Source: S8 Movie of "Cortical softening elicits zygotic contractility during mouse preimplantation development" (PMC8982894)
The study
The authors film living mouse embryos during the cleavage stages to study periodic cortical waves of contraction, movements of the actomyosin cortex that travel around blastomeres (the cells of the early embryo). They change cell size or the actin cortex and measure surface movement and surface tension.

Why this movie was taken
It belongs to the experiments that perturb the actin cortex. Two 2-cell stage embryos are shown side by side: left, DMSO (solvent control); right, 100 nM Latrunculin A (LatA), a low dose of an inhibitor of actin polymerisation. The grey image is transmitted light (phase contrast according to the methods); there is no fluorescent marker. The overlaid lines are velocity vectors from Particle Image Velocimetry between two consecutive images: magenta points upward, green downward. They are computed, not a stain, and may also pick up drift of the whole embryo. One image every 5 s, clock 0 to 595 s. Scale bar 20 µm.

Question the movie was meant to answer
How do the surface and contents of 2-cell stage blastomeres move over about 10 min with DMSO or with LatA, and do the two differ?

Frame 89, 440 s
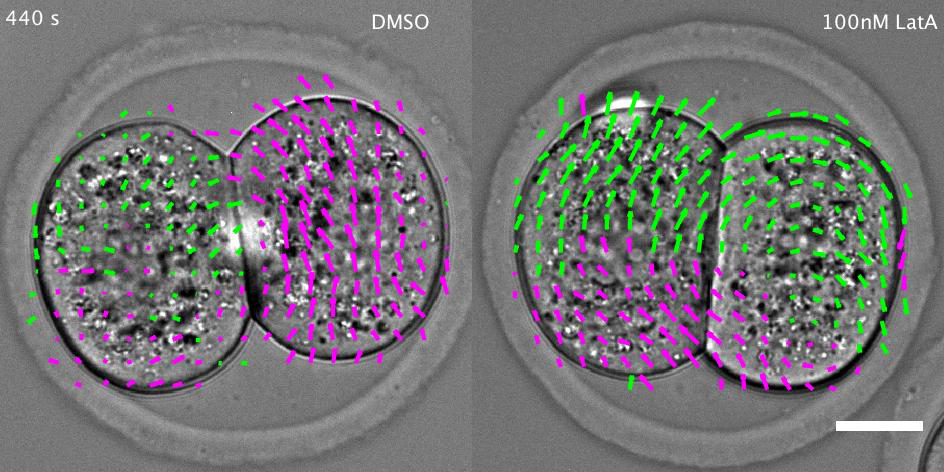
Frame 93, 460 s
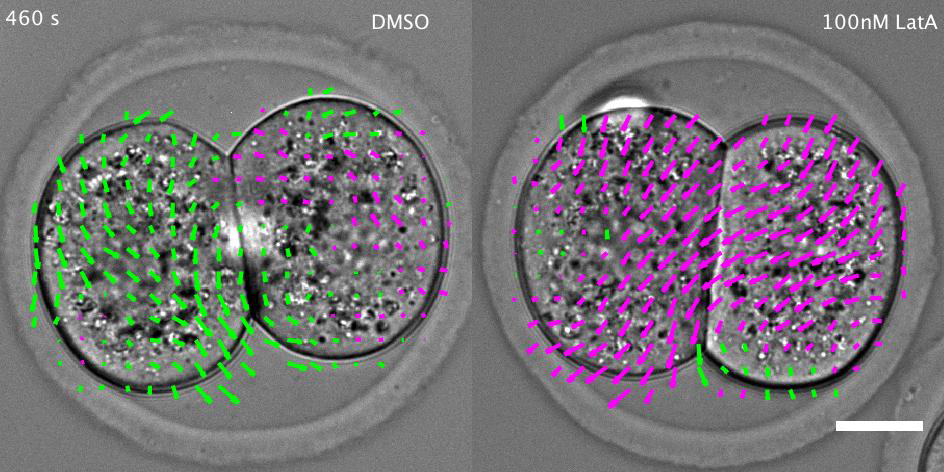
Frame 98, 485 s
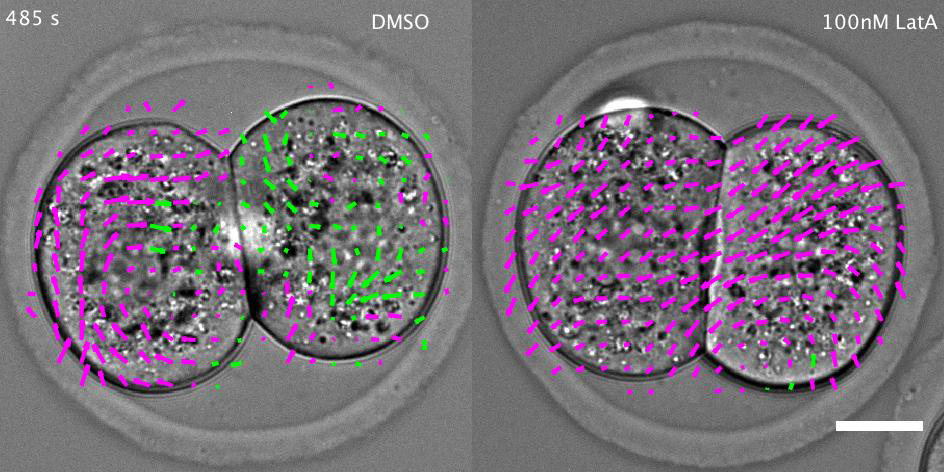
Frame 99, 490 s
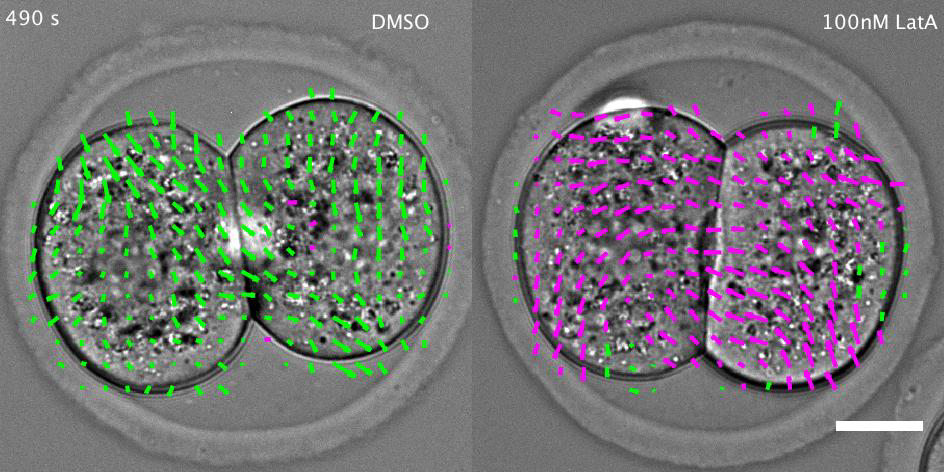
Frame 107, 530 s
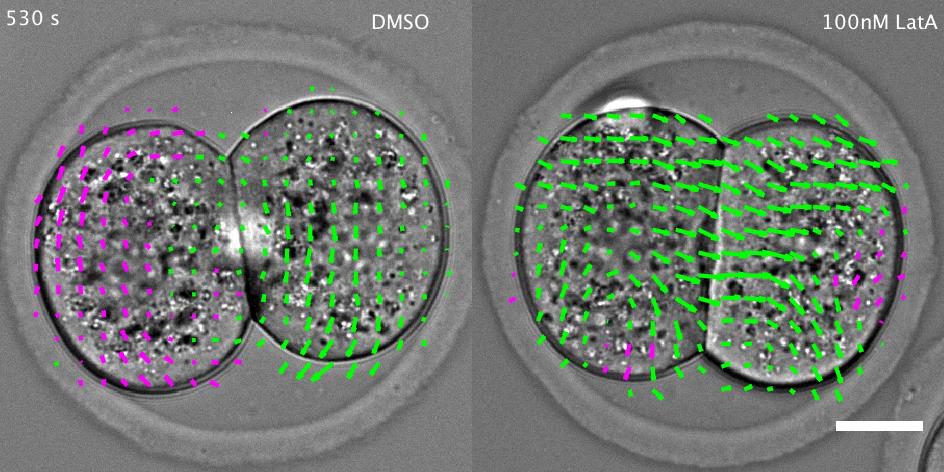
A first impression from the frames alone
Active motion alternates between opposite poles of one cell during a single contraction. Seen: the lower half moves up while the upper is nearly still at 450 s; the upper half moves down while the lower is still at 470 s; both move inward at 480 s; the lower half leads again at 490 s. The cell shortens by nearly 2% from about 465 s and widens across. Inference: the tension maximum may pass from pole to pole in about 20 s, or two cortical sites may pulse alternately. This is the best place to look for a wave, because neither uniform translation nor in-plane rotation produces that gradient. Shared translation added to a symmetric squeeze could mimic the alternation.

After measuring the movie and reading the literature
Cell ends take turns during one contraction
In one drug-softened two-cell mouse embryo, the lower, then upper, then lower end of one cell really moves inward during a single shortening, but this movie cannot tell contraction at two places from a squeeze added to the cell's own up-and-down shift, and a single wave crossing the cell is unlikely.

Untested first: there is no cortical marker, z-stack or second LatA embryo, so the cause of this motion cannot be shown here. The result is one event in one cell.

The motion is real. With the overlay masked and zona drift removed, the lower end of the right LatA blastomere moves inward by about 1.9 px (0.43 µm) from 425 to 455 s. The upper end then moves inward by 1.9 px from 455 to 480 s while the lower hardly changes, and from 480 s both move in with the lower leading. Frame noise is about 0.1 px, and the interior follows the same order. Meanwhile the cell shortens by about 1.9% and widens as its contact moves into the neighbour.

The order is rare: 1 of 21 sustained squeezes in six 2-cell-stage blastomeres, counting leads above 0.05 px per frame. A scaled limit adds one DMSO squeeze. Rocking of the two free ends, by contrast, is seen in 6 of 6 cells. Yet rarity does not make it more than chance: shifting one pole's record in time gave two clear lead changes within an equally deep squeeze in 26% of shifts.

My preferred reading, at about 0.6, is a squeeze added to an up-then-down shift of the body. From 455 to 475 s the left cell shifts down by nearly as much, and in its frame both ends move inward throughout 455-490 s, as the reader's refutation asked. Against the contact corners the order itself changes. Several results oppose this reading. The lead still changes twice in the left cell's frame. That frame improves only 1 of the cell's 5 squeezes and worsens 3. The upper arc flattens when shift plus stretch predicts the opposite, and the lower half deforms more at two times. The good fit of shift plus stretch is nearly forced with two poles.

Two local pulses in turn therefore stay open, at about 0.3, although curvature in narrow sub-arcs disagrees. A single crossing wave is unlikely: it would need about 4 µm/s over 81 µm of rim, against 0.3-0.8 µm/s plotted by the paper in other cells.

The paper reports LatA oscillations (Fig 4D-G, S7 Table), not pole order. The nearest opened paper besides it, PMC6264906, adds rigid motion and deformation in starfish oocytes. One caution: S8's vector colours follow left-right motion, not up-down.

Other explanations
(1) Two cortical sites pulsing in turn: about 0.3. For: points (a), (c), (d) above; Fig 3A marks two opposite flattened sites at one time in a 16-cell-stage blastomere. Lower-arc curvature rebounds between 450 and 465 s in 4 of 4 fitting windows. Against: 10-degree sub-arcs do not agree: of five lower sub-arcs none shows a clean dip-rebound-dip, and upper sub-arcs move in different directions. Order rare (1 of 21) and not above chance.

(2) One wave crossing pole to pole in about 20 s: about 0.03. The free rim between the poles is 81 µm, needing about 4 µm/s; the paper plots 0.3-0.8 µm/s, but in 16-cell-derived cells without LatA. Left-over deformation has direction 0.27; an injected 0.45 µm/s wave of 0.3 px gave -0.35 and of 0.5 px -0.66. Only one injected direction was tried, and the real-wave control was mixed (0.03 and 0.39 on full rims), so this test alone is weak; speed is the main argument.

(3) Microscope or zona drift: about 0.02. Small and subtracted.

(4) Rolling or focus change: about 0.05. Normal texture persistence; rim contrast changes within the movie's range, equatorial range not obtained. Slow tilt not excluded.

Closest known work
PMC8982894 (source, opened): nearest. Same embryos, same oscillation; two opposite flattened sites at once in one 16-cell-stage blastomere (Fig 3A). Left as new: the order of poles within one shortening of a LatA 2-cell blastomere, seen once.
PMC6264906 (opened, passages): starfish oocyte; band of flattening passes pole to pole in about 7 min; flows predicted from surface motion and add linearly to rigid motion. Same principle of separating shift from deformation; differs in a single slow meiotic wave.
PMC5636809 (search abstract only): cdk1 gradient guides the starfish wave; different trigger.
PMC12148041 (search abstract only): fly fat body cells, actomyosin waves deform and move the cell; different system.
PMC8096435 (search abstract only): myosin mutants in mouse preimplantation.
No report of pole alternation in 2-cell mouse blastomeres in 4 searches; a limited search.

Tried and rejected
Vector colour as direction: rejected. Curvature as a reference-free test: lower-upper-lower on broad arcs, but sub-arcs disagree, so undecided. Claim that repeated lead changes are ordinary: first count 3 of 5 in this cell included leads below 0.05 px; with a limit 1 of 5, so withdrawn. Left-cell frame as a general correction: fails in other squeezes. Directional spectrum: weak controls. First left-cell contour was wrong and retraced; S4 fragment contour wrong and dropped. Interior patch flow scattered in the injection check (-0.21 to -0.41 for -0.4; 0.54 to 0.97 for 0.5; one patch failed), so rim numbers carry the weight.

